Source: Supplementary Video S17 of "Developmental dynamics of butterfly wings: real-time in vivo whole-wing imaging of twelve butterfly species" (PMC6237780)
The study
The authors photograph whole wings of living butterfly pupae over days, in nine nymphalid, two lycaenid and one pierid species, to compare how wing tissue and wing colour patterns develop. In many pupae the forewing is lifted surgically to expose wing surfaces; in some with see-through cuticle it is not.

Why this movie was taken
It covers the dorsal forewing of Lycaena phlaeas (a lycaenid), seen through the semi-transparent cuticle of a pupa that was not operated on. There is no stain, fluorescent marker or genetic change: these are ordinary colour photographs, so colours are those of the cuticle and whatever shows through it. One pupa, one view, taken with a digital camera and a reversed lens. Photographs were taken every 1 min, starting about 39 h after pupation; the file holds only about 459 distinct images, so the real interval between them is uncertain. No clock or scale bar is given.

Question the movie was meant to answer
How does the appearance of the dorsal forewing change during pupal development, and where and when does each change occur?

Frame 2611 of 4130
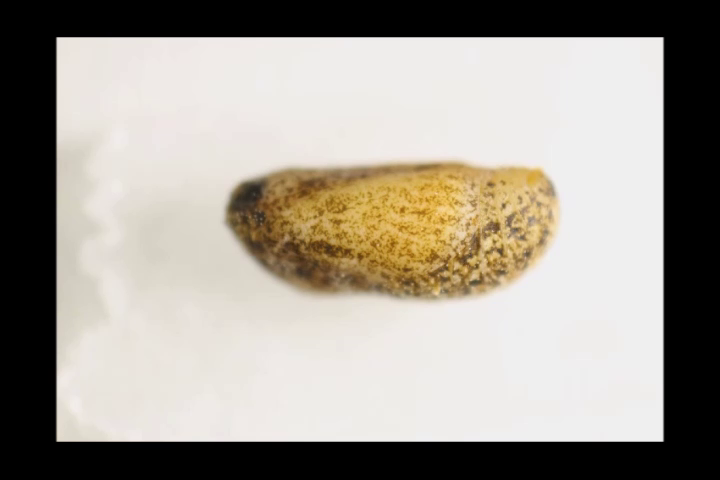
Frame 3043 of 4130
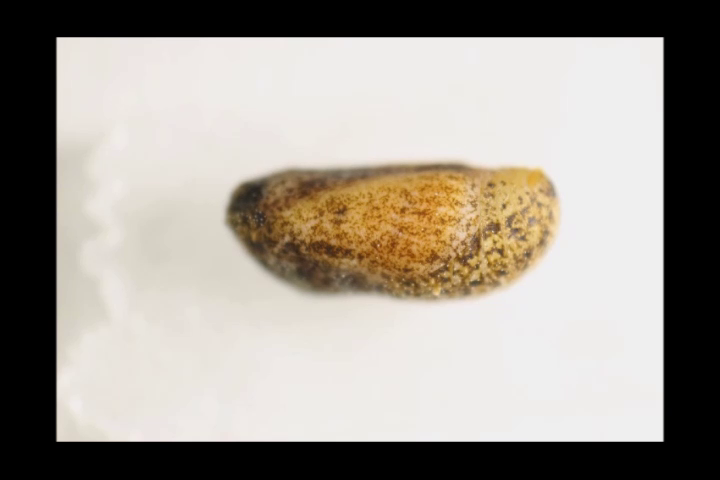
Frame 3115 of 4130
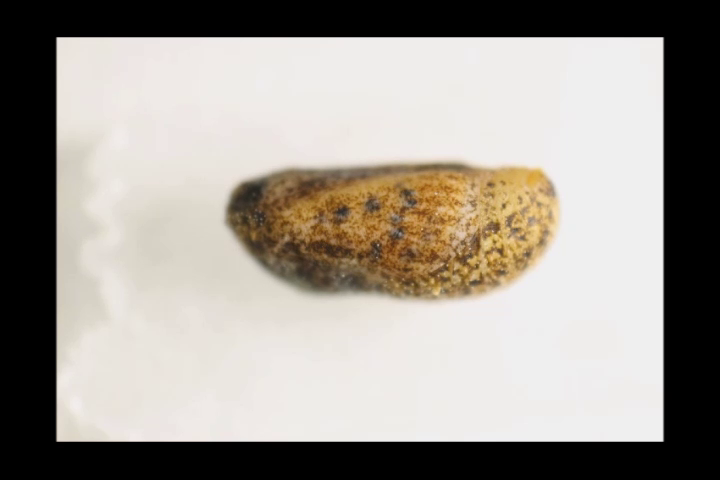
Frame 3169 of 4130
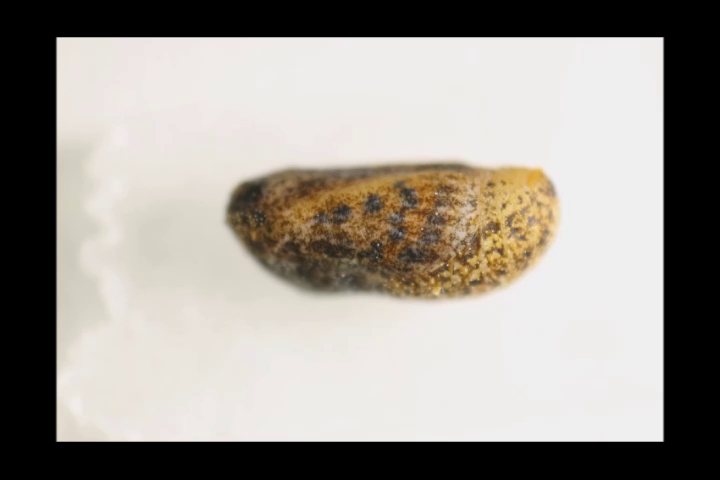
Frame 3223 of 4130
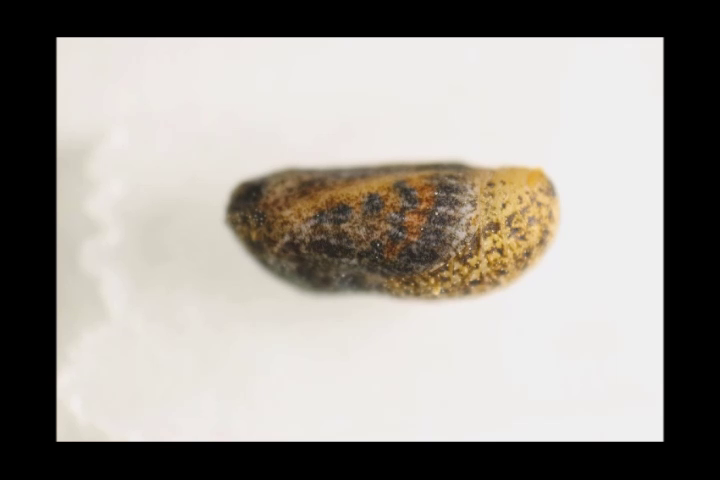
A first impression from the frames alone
Future black or charcoal areas pass through a golden-orange phase, which may be the wing's underside showing through. Seen: gold to orange spreads diffusely over most of the wing (2611-3063). This includes ground that later becomes charcoal and at least the inner part of the later border. Only small sharp-edged blocks beyond and inside the outer spot row stay copper (3298-3853). The notes treat the early orange as dorsal scale pigment. There are three alternatives: (a) future melanic scales first take up orange pigment and are then overprinted, (b) orange and black sit in different scale layers (ground versus cover), or (c) the orange belongs to the forewing's ventral surface, seen through dorsal scales that are still unpigmented. Established knowledge: the adult forewing underside in this species is orange with black spots in roughly the same places as on the upper side. The first orange and even the first spots could therefore be partly ventral, with dorsal melanin later covering them. That would change what the movie measures as the 'dorsal' sequence.

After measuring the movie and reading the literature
Copper butterfly wing turns gold before black
In the one pupa filmed, most of a small copper's forewing turns gold-orange before it blackens, whether that part ends copper or black; the colour and first spots do not match the underside pattern filmed in one other pupa, so the underside is not the likely main source, although wing sides were never examined separately.

The decisive test, separating the two faces of a golden-stage wing, cannot be run on these movies. What follows compares one dorsal-view pupa with one ventral-view pupa.

The small copper's forewing does turn gold-orange before it blackens, including ground that ends dark. From frame 2300 to 3043, redness (a*) rose by about 12 in future copper, 11 in future spots and 7 in base and outer border, against under 2 on the abdomen. Background and registration were stable. Until about frame 3100 copper was no redder than neighbouring dark ground beyond chance: 1.04 at 3043 against 1.25±0.58 for 84 shifted masks. At 3140 the same test detected the pattern. A small early excess remains possible, since 4 of 5 copper blocks were slightly redder than both flanks. The gain is graded and hardly reaches the outermost border.

Is this the underside showing through? In S15, where the underside faces the camera, colour starts at the tornus and costa. When the basal cell spot becomes detectable, the tornal area is already much darker. In the dorsal view the cell spot comes first and the tornal area is neither darker nor redder than mid-wing; its tornal point darkens 120 file frames after the first spot. Six of six tracked spots precede it. In one Zizeeria maha pupa filmed the same way, no discrete underside dots were seen before the wing blackened, though its underside is spotted. The first spots are therefore probably dorsal, and the orange does not carry the underside layout.

Some gold may not be orange pigment. Exposed dorsal hindwing ground that ends black also gained about 7 units of a* in 2 of 2 pupae. Z. maha goes peach too, but its underside turns tan-orange, so it does not settle this. My reading, at about 55%, is dorsal tan plus diffuse dorsal orange, later covered by melanin. Its dorsal origin is inferred. Whether single scales carry both pigments is untested.

Several results pull the other way. The reddest point lies toward the costa, where the underside is also orange. Hindwing orange follows its final band before black appears, whereas forewing orange does not. Adult butterfly wings can be translucent. Timing does not decide, because ventral and dorsal orange rise together. Show-through as the main source stays at about 15%.

The source paper already reports red first, then spots, then margin; states that the ventral order differs; and proposes overpainting (Fig 9; Fig 12). It does not test show-through in the passages read. The observation is real but essentially published, and the underside interpretation is not supported.

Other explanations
(a) Generic pre-melanin tan or whole-stack colour with little orange pigment: about 22%. For: exposed hindwing ground gains about 7 a* in 2 of 2 pupae; Z. maha forewing a* goes -8.9 -> 2.0. Weakened: Z. maha b* falls 59 -> 42 and its underside also turns tan-orange distally (Fig 8b), so it is not an orange-free control. Against: the S17 disc exceeds base and border and keeps b* near 50.
(b) Ventral forewing orange is the main source of the diffuse gold: about 16%. For: the costal-side maximum, the missing copper pre-pattern, and compatible timing. On a scale from eye reddening to eclosion, half rise is about 0.51 in S17 and 0.53 in S15 ventral, but S15 dorsal hindwing orange is also about 0.53, so timing does not decide. P. rapae ground looks yellower before the end, b* 50 -> 37. Against: no tornal excess, in redness or darkness.
(c) First spots are ventral: about 6%. Against: wrong order, and no dots in Z. maha. Faint dark bands in Z. maha (Fig 8c), which the authors call dorsal, could be blurred ventral spots; that was not tested.
(d) Lighting, drift or white balance: about 1%.

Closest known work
PMC6237780 (source, opened in parts) is nearest: same movie, red before black, dorsal order unlike ventral, overpainting. Left as new: only the colour traces, the copper/black matched test and the show-through check, which are small additions.
PMC10057065 (opened in parts): adult butterfly wings are translucent and ventral scales can add to dorsal reflection. Same optics; adults of other species, no development.
PMC3922110 (opened in parts): Optix marks red-scale precursors separately on dorsal and ventral Heliconius wings with offset boundaries. Different species and stage.
PMC8320941 (opened in parts): Z. maha pupal wing imaging; says adult forewing patterns can be seen through the cuticle just before eclosion. No show-through test in the passages read.
PMC3931798 (opened in parts): J. orithya hindwing imaging; not this question.

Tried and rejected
Timing against eye reddening and eclosion: ventral forewing and dorsal hindwing orange rise together, so it cannot separate sides. Copper pixels that darken like a spot and then clear: not found, copper darkens less than the ring at 3090-3115. Jump in spot position: none in 4 of 4. Late copper darkening and rebound as proof of show-through: confounded, because the abdomen also dips in L 78 -> 71 -> 78. Z. maha as an orange-free control: withdrawn after Fig 8b showed its underside tan-orange. S16 after 4801 is near black saturation and was not used. A check output was cut off; S16, S14 and S19 values come from a check.

